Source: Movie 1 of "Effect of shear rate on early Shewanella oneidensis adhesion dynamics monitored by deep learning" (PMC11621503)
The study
The authors pass a suspension of Shewanella oneidensis MR-1 through a rectangular glass capillary (0.2 x 2 x 100 mm) at wall shear rates from 0 to 1250 per second, and use a trained neural network (YOLOv8) to detect bacteria at the wall and a Kalman filter to track each one.

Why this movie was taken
It is an example of detection and tracking at the capillary wall during the first 14 min of an experiment. Bacteria constitutively express GFP (green). Single-panel epifluorescence view, 40x objective, focused on the wall. Boxes mark detections; numbers appear to be track labels; box colours come from the Kalman filter operation, not from a stain. Flow is from right to left. Recording was at 0.5 frames per second; playback frames may be repeated. The stated field is 550 x 310 µm, but the frame shape does not match this, so scale is uncertain. Shear rate is not stated; the wall is probably the upper one.

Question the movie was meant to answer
What do individual bacteria do at the wall over this period, and how well does the software detect and follow them?

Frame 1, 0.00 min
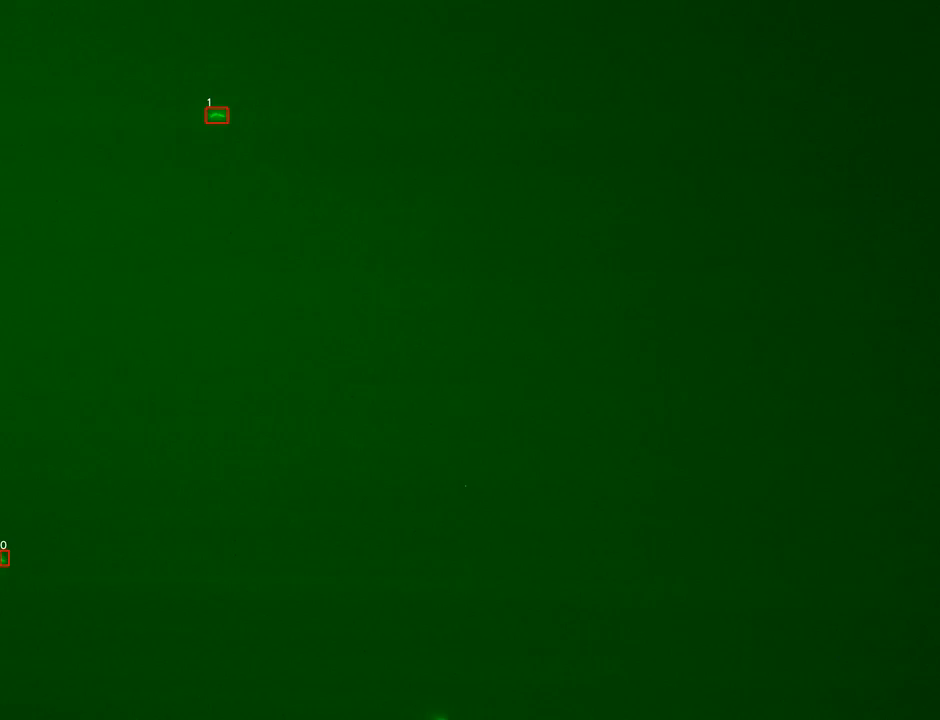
The glass wall is still almost uncolonised, with *Shewanella oneidensis* only beginning to settle from the passing suspension. This Gram-negative rod swims with a single polar flagellum. From other work, its MSHA pili help it make first contact with surfaces, and the large adhesin BpfA, which disappears from outside the cell when cyclic-di-GMP is depleted, strengthens attachment (PMC4523816); none of these is labelled here.

Flow carries cells along the capillary, while swimming, diffusion and sedimentation can bring them across the slow layer near the wall. There, shear has opposing effects: flow supplies new cells, but drag and torque can roll them, slide them or pull them off before their bonds mature. The experiment asks which cells arrive, stay, move or leave.

Constitutive GFP reports where cells are, not whether they have committed to adhesion. Only two detections are marked: a short, slightly curved rod lying roughly along the flow, and a cell cut off by the downstream edge. A faint glow at one side of the field has no box and may be another cell. The diffuse haze probably includes out-of-focus suspended bacteria and medium fluorescence. One frame cannot tell an attached cell from one drifting past close to the wall.

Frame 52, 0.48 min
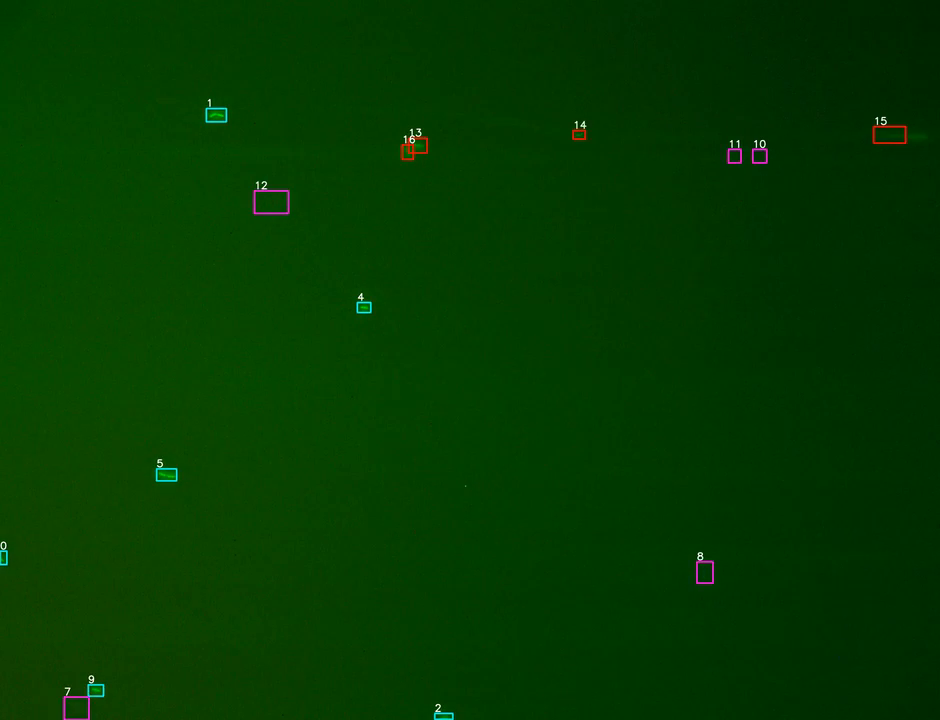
The wall has begun to capture cells from the flow. Cells 0 and 1 hold their places for the whole interval, so they are attached rather than drifting. The earlier faint glow also persists as track 2, supporting the reading that it was a cell cut off by the field edge. Cells 4 and 5 arrive about 10 s in and stay; cell 9 is newly marked, too recent to call stable.

Cell 5 first lies steeply across the flow, then within about 5 s turns nearly parallel to it, with little movement of its centre, and stays there. Its first contact probably left it free to rotate under shear torque, or by its own motility, before more of the body was held. Its almost fixed centre gives no clear sign of a pole-tethered cell swinging downstream.

Other cells pass without staying: a faint streak beside box 15 is probably a moving cell blurred during exposure. Several boxes, including 8 and 12, enclose no distinct cell, probably predicted positions of lost tracks, so boxes overcount adhesion.

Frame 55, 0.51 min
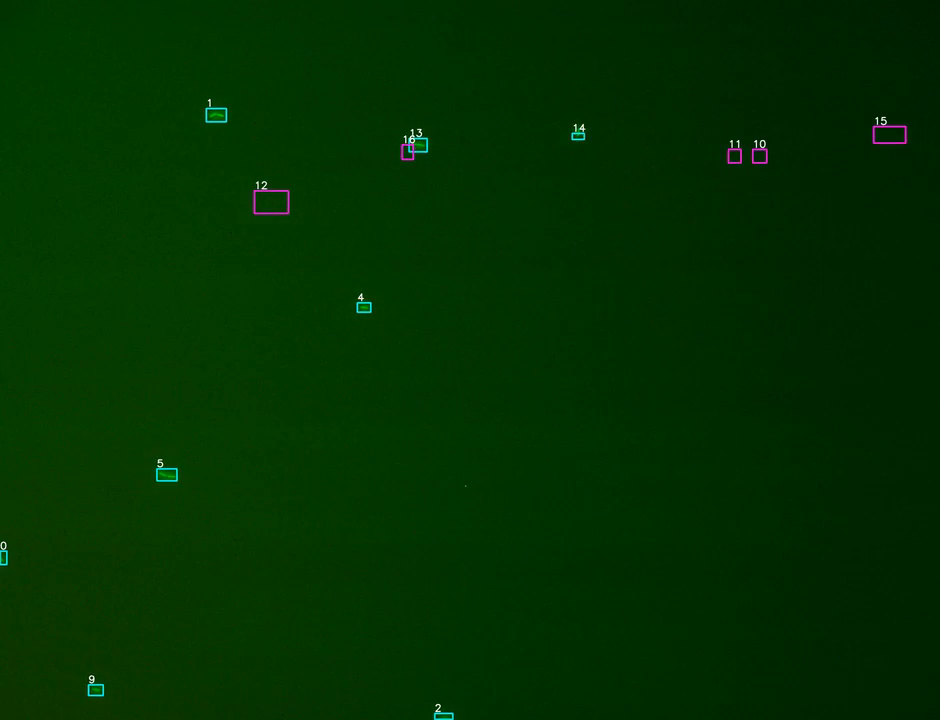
The wall separates two fates among the newest arrivals: brief capture and continued transit. Cell 13 holds its place over these 2 s or so and shows a more distinct rod, lying nearly along the flow, so it has probably made at least a reversible contact. Cell 14 also stays, but its faint glow now extends across the flow beyond its box, hinting that a loosely held body is turning or tilting. It is too dim to be sure, and one interval cannot show firm adhesion for either.

The streak beside box 15 is gone, as expected for a cell swept on by the flow rather than caught. Boxes 15 and 16 remain in place without a distinct cell, and empty box 7 has been dropped, supporting the view that the tracker briefly keeps lost tracks.

Cells 0, 1, 2, 4, 5 and 9 do not visibly move; cell 9 now looks retained, though only briefly.

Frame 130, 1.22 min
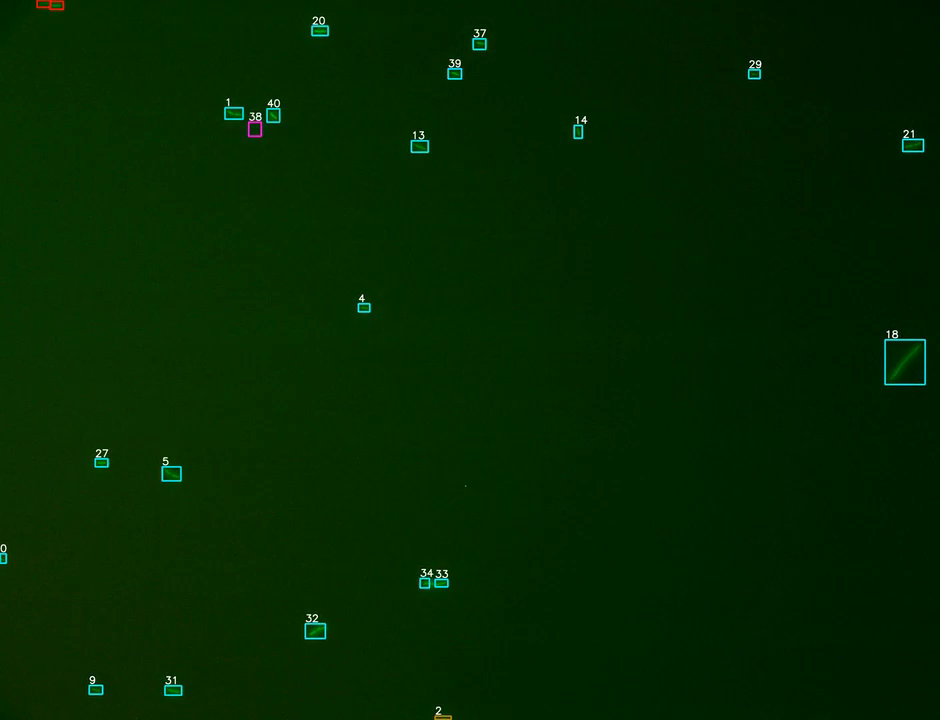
Capture now outpaces loss: all eight earlier tracked cells remain, and about twelve more tracks have joined them, mostly after 1 min. Cells 20 and 21 have been held since about 0.75 min, while 37, 39 and 40 are too recent to call attached. Other tracks, such as 23 to 25, disappear, so contact is still often brief. The 33 and 34 boxes may split one cell.

Held cells are not immobile. Cell 1 shifts toward the stated upstream side by roughly a body length, then stops by about 0.87 min; newcomer 32 makes a similar shift as a blurred body before settling oblique. If the flow runs as stated, drag would push them the other way, so flagellar swimming, pilus pulling or pivoting about an upstream contact probably contributes; if the flow in this view is reversed, drag alone would do it. Cell 14 now lies across the flow, supporting its suspected turn. Cell 5 turns oblique again, so its alignment was not lasting.

Cell 18, two to three times longer than its neighbours, stays oblique from 0.63 min. It is probably a filament or undivided chain, and holding this angle against shear suggests more than one contact.

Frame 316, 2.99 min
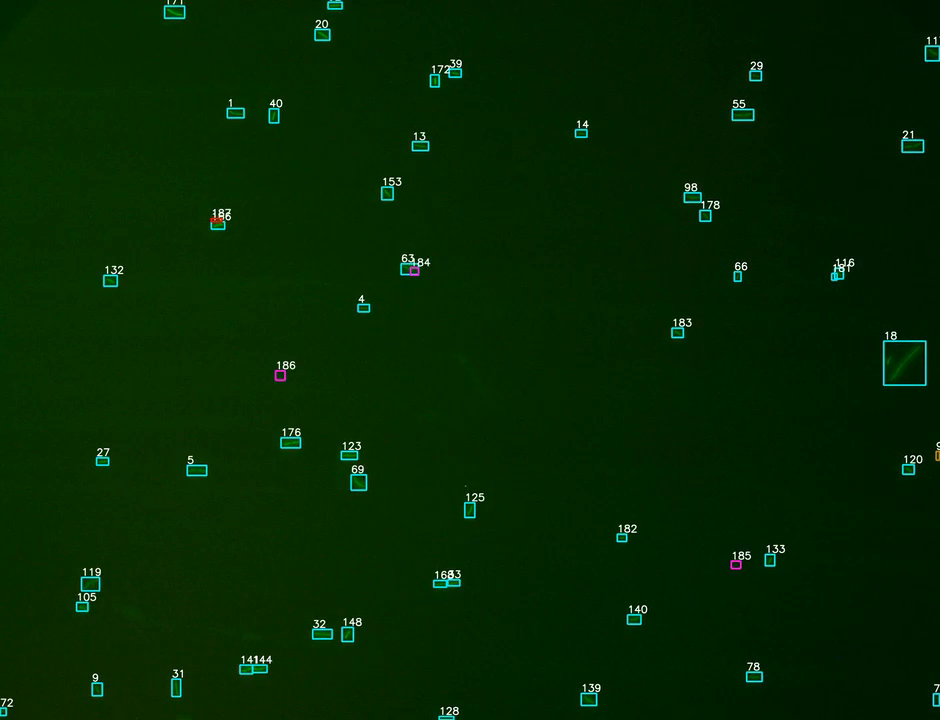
The wall now gains cells quickly, roughly doubling from about 20 tracks to just over 40, with most of the gain after 2.1 min. Division is too slow to explain this, so the flow is supplying them. Loss continues: 37 goes by 1.52 min, 59 by 2.11 min, and long-held cell 0 by 2.40 min, though at the field edge it may have detached or slid out of view. Labels reach 187, but refound or split tracks inflate that number.

Cell 5 realigns with the flow and shifts toward the stated upstream side by about a body length, stopping by about 1.9 min. Newcomer 63 shifts the same way while swinging across the flow and back. Cells 31 and 40 come to lie across it. No lasting track shifts clearly the opposite way. Motility or pivoting about an upstream contact would explain this under the stated flow, and drag would if the flow is reversed; either way, early bonds probably still allow sliding and rotation.

Tracks 33 and 34 merge, then split again as 33 and 168, supporting one cell boxed twice. Cell 18 keeps its angle, consistent with several contacts, and a short neighbour now shares its box.

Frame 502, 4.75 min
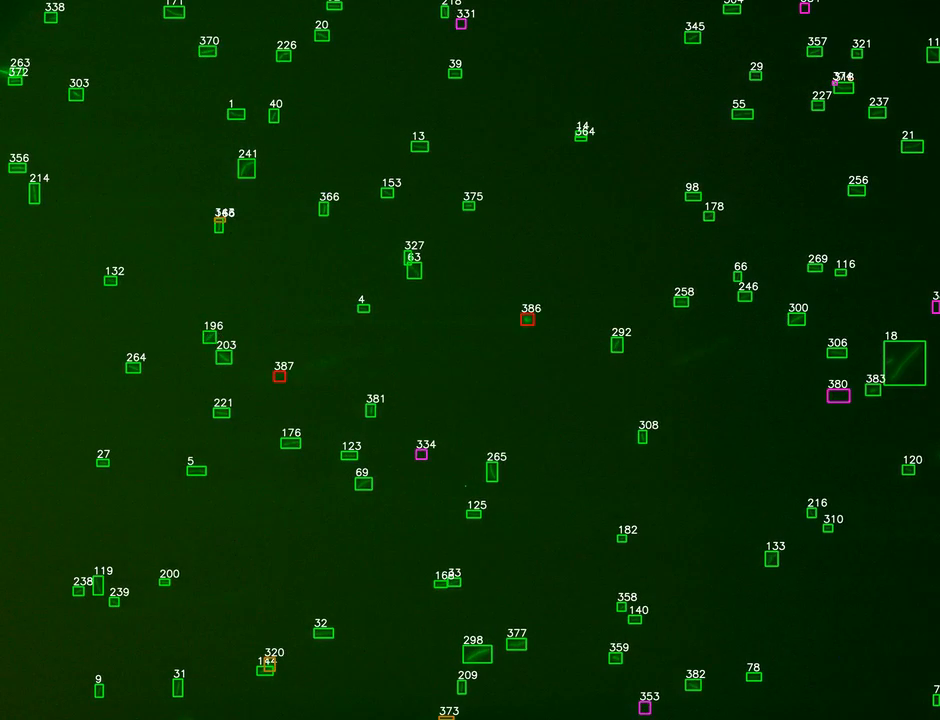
The wall is still gaining cells faster than it loses them: established tracks roughly double again to about 80, with a marked rise after 4.46 min. Newcomers such as 214, 221 and 265 stay once they arrive, scattered across open glass rather than paired beside older cells. This again points to supply from the flow rather than division. The faster gain may reflect more cells reaching the near-wall layer, although duplicate boxes inflate it.

Loss continues alongside: 148 goes by 3.28 min, 172 by 3.87 min and 183 by 4.46 min, while 242 arrives, holds its place for about half a minute and then vanishes.

Retained cells still reorient. Cell 125 turns along the flow by 3.58 min, as does 269 between 3.87 and 4.46 min, with little displacement, whereas 63 and 119 turn across it. Shear alone would not explain these opposite turns; motility or uneven, changing bonds probably contribute. Cell 18 holds its angle, and the long newcomer 298 also lies oblique.

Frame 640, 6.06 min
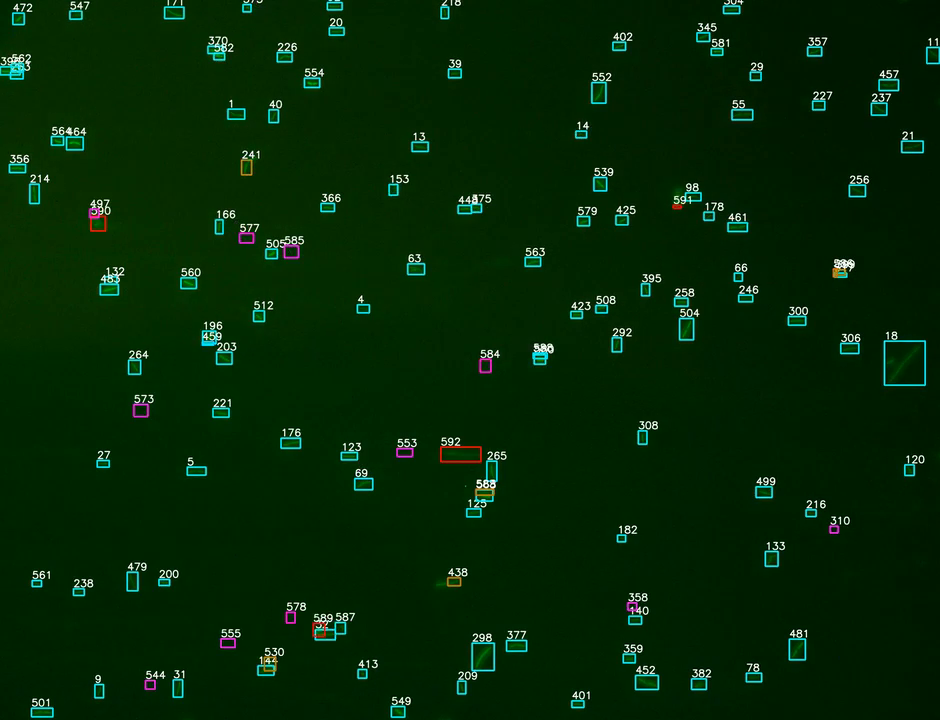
The wall keeps filling, but the gain is no longer accelerating: from roughly 80 established tracks to about 100. About 200 new labels appear, so many contacts are brief, or the tracker is relabelling or duplicating cells. Cells 395, 423, 461 and 504 arrive at different times on open glass and stay, while 475 is lost soon after. Cell 383 goes by 4.97 min and 269 by 5.19 min. Cell 119 empties by 5.41 min in the same sample that 479 appears about two body lengths to the stated upstream side with the same steep angle, so this is probably one cell released and recaught.

Cells 20, 306 and 345 shift the same way by up to about a body length and then hold, like cells 1, 5 and 63 before them. In *Pseudomonas*, pili pull anchored cells upstream in shear (PMC6787227), so pilus retraction is one candidate, alongside swimming or pivoting. Plain drag would produce the same shifts if the flow in this view is reversed.

The long cell 298 swings steeply across the flow around 5.4 min, so length alone does not fix orientation. Cell 18 still holds its angle, probably through better-distributed bonds. Cell 366 turns along the flow, and 264 turns across it.

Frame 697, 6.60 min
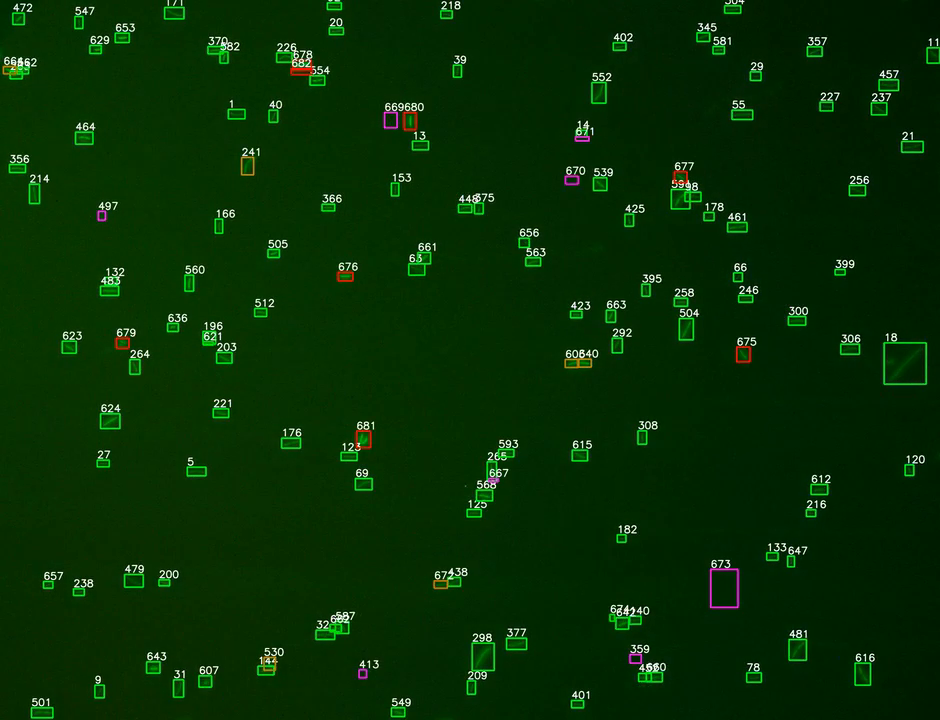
Capture still clearly outpaces loss at the wall: established tracks rise from about 95 to nearly 110 in half a minute, as more than twenty lasting tracks begin and fewer than ten end. Most of the roughly 90 new labels are therefore brief contacts or relabelling, but 612, 615, 616, 623 and 636 arrive on open glass and remain. Cells 382, 508, 579 and 580 go, and so does cell 4, gone by 6.51 min after about six minutes in place. Long residence therefore doesn't guarantee irreversible adhesion; its bonds probably failed, although a missed dim cell is possible. The wide boxes 592, 609 and 637 vanish almost at once, probably passing cells blurred by motion.

Retained cells continue to pivot both ways. Newcomer 624 first lies across the flow, then turns toward it within about 15 s; 479 turns the same way, while 39, 547 and 560 turn across it. Cells 209, 227 and 464 shift slightly toward the stated upstream side, again all one way. Cell 18 remains oblique, and 298 now holds its angle too.

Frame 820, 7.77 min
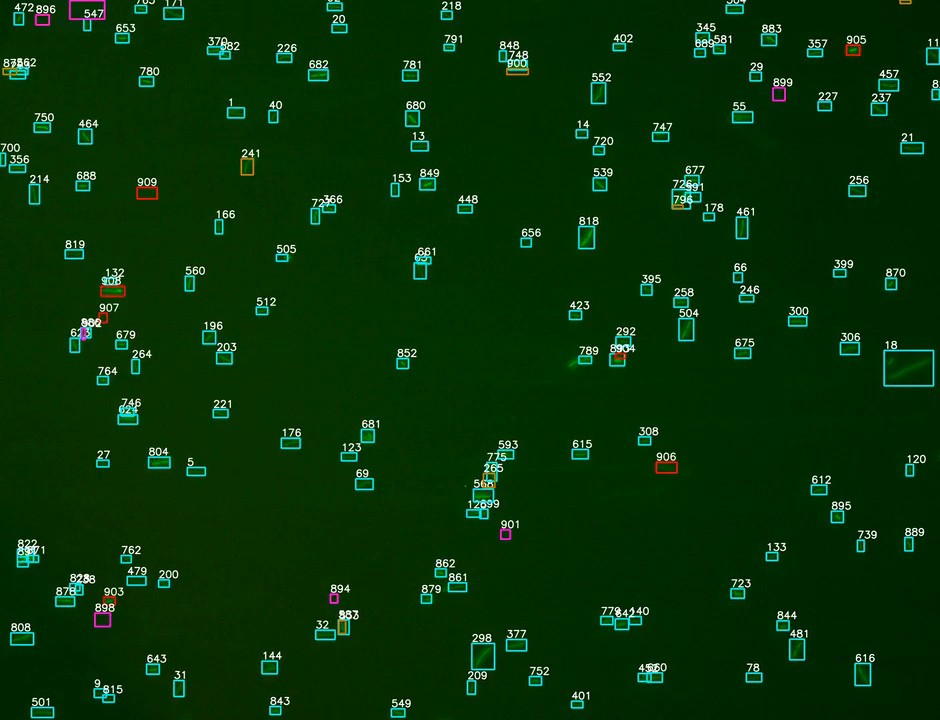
Capture goes on outpacing loss: established tracks rise by about a fifth, to nearly 130, though duplicates inflate this slightly. Five of the newest contacts then (675, 677, 679, 680 and 681) are retained, whereas 676 goes by 6.79 min. Cells 764, 804 and the longer, oblique 818 join later. Losses include 216 by 6.79 min and 182 by 7.19 min. Cell 55 drops out and returns in place, probably a missed dim cell.

Cell 18 no longer holds its angle: between 6.60 and about 7.5 min it turns from roughly 40 degrees to under 15 degrees from the flow axis. Its end on the stated downstream side stays nearly fixed while the other end swings, so bonds are probably strongest at the fixed end. Drag in the stated direction would tend to fold that free end back, so motility, new bonding or a reversed flow may be responsible. Cells 63, 461 and 623 turn across the flow; 479 turns along it.

The fuzzy cell successively marked 640, 744 and 789 is probably loosely tethered and relabelled. Cell 624 shifts about half a body length toward the stated upstream side near 7.11 min as newcomer 746 settles beside it; no cell is left behind, so the movement is probably real.

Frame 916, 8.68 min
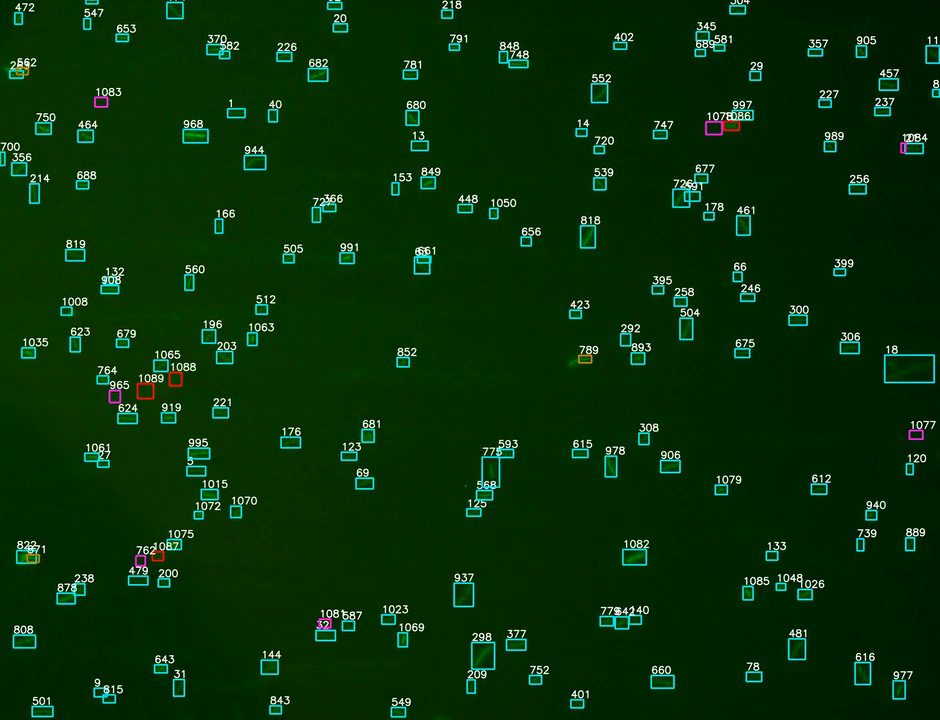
The wall still gains cells: established tracks rise by about a tenth, to about 140. About 180 new labels appear, so most are brief contacts or retracking. The flow still delivers cells that stay, including 919, 978, 991 and 1015. Losses include 861 and 862 by 7.92 min and 780 by 8.53 min. Cell 804 creeps toward the stated upstream side until its box empties at about 8.08 min; a blurred glow then lies just beyond it, and 995, similar in size and alignment, settles there seconds later. It is probably one cell released and recaught.

Cell 762 creeps the same way over about 45 s, covering roughly a body length, until its box empties just behind new track 1087. Cell 395 also shifts. Around 8 min a blurred cell is marked in turn as 942, 946, 957, 964 and 970 over about 7 s, travelling the same way close to the wall. Swimming or pilus pulling could do this, but so could near-wall flow opposite to the stated direction, with these cells rolling or sliding under drag.

Cell 18 turns slightly further toward the flow. Cell 241, probably relabelled 944, turns from across the flow to along it, whereas 937 ends more steeply across it. Cell 55 probably continues as 997, and 21 as 1084, so label loss need not mean detachment.

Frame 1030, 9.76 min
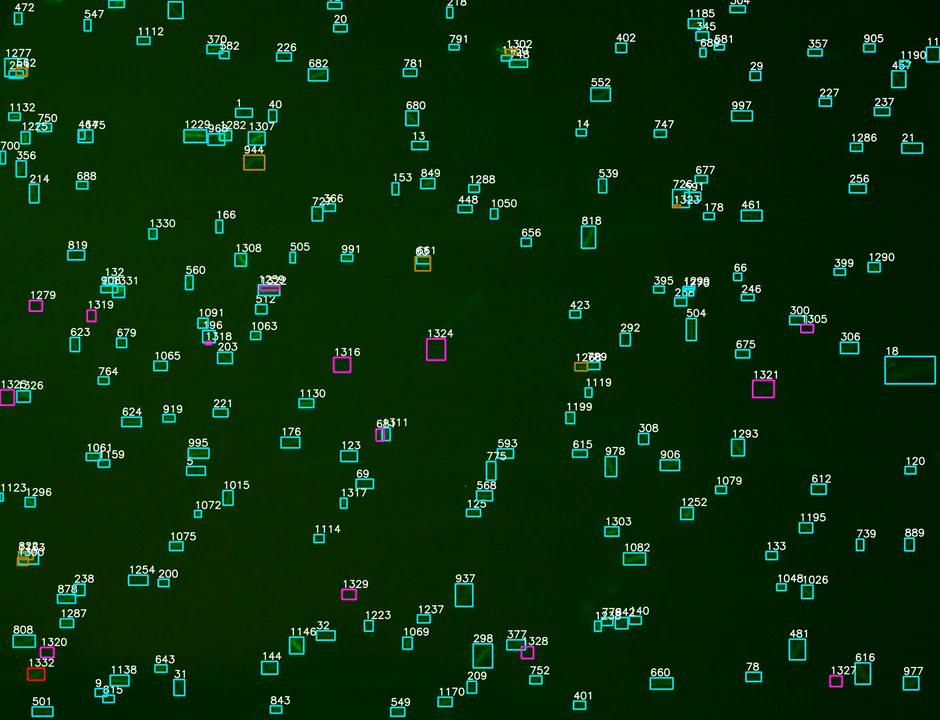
The wall keeps gaining slowly: established tracks rise by nearly a tenth, to about 154, while about 240 new labels appear, so brief contacts and relabelling still dominate the labels. Durable capture continues. Cells 1114, 1119 and 1130 arrive by 8.86 min, and the steeply oblique 1146 by 9.04; all stay. Cell 893 goes by 9.04 min, 587 by 9.22 and 1035 by 9.76.

Track 762, which had crept toward the stated upstream side, ends by 8.76 min, and 1087, probably its next position about a body length on, is lost with it. Its advance therefore probably ended in release rather than firmer attachment. Cell 1015 moves the same way by about a body length between 8.86 and 9.22 min, pauses, then turns across the flow by 9.76. Separate advance and rotation suggest that it slid or was pulled before its remaining contact allowed a pivot. Cells 461 and 977 swing back along the flow while shifting the same way, fitting rotation about an end contact; 457 turns across it.

Cell 18 settles almost along the flow axis, within about 5 degrees. Label 21 returns where 1084 was, supporting relabelling; 479 similarly becomes 1254 in place.

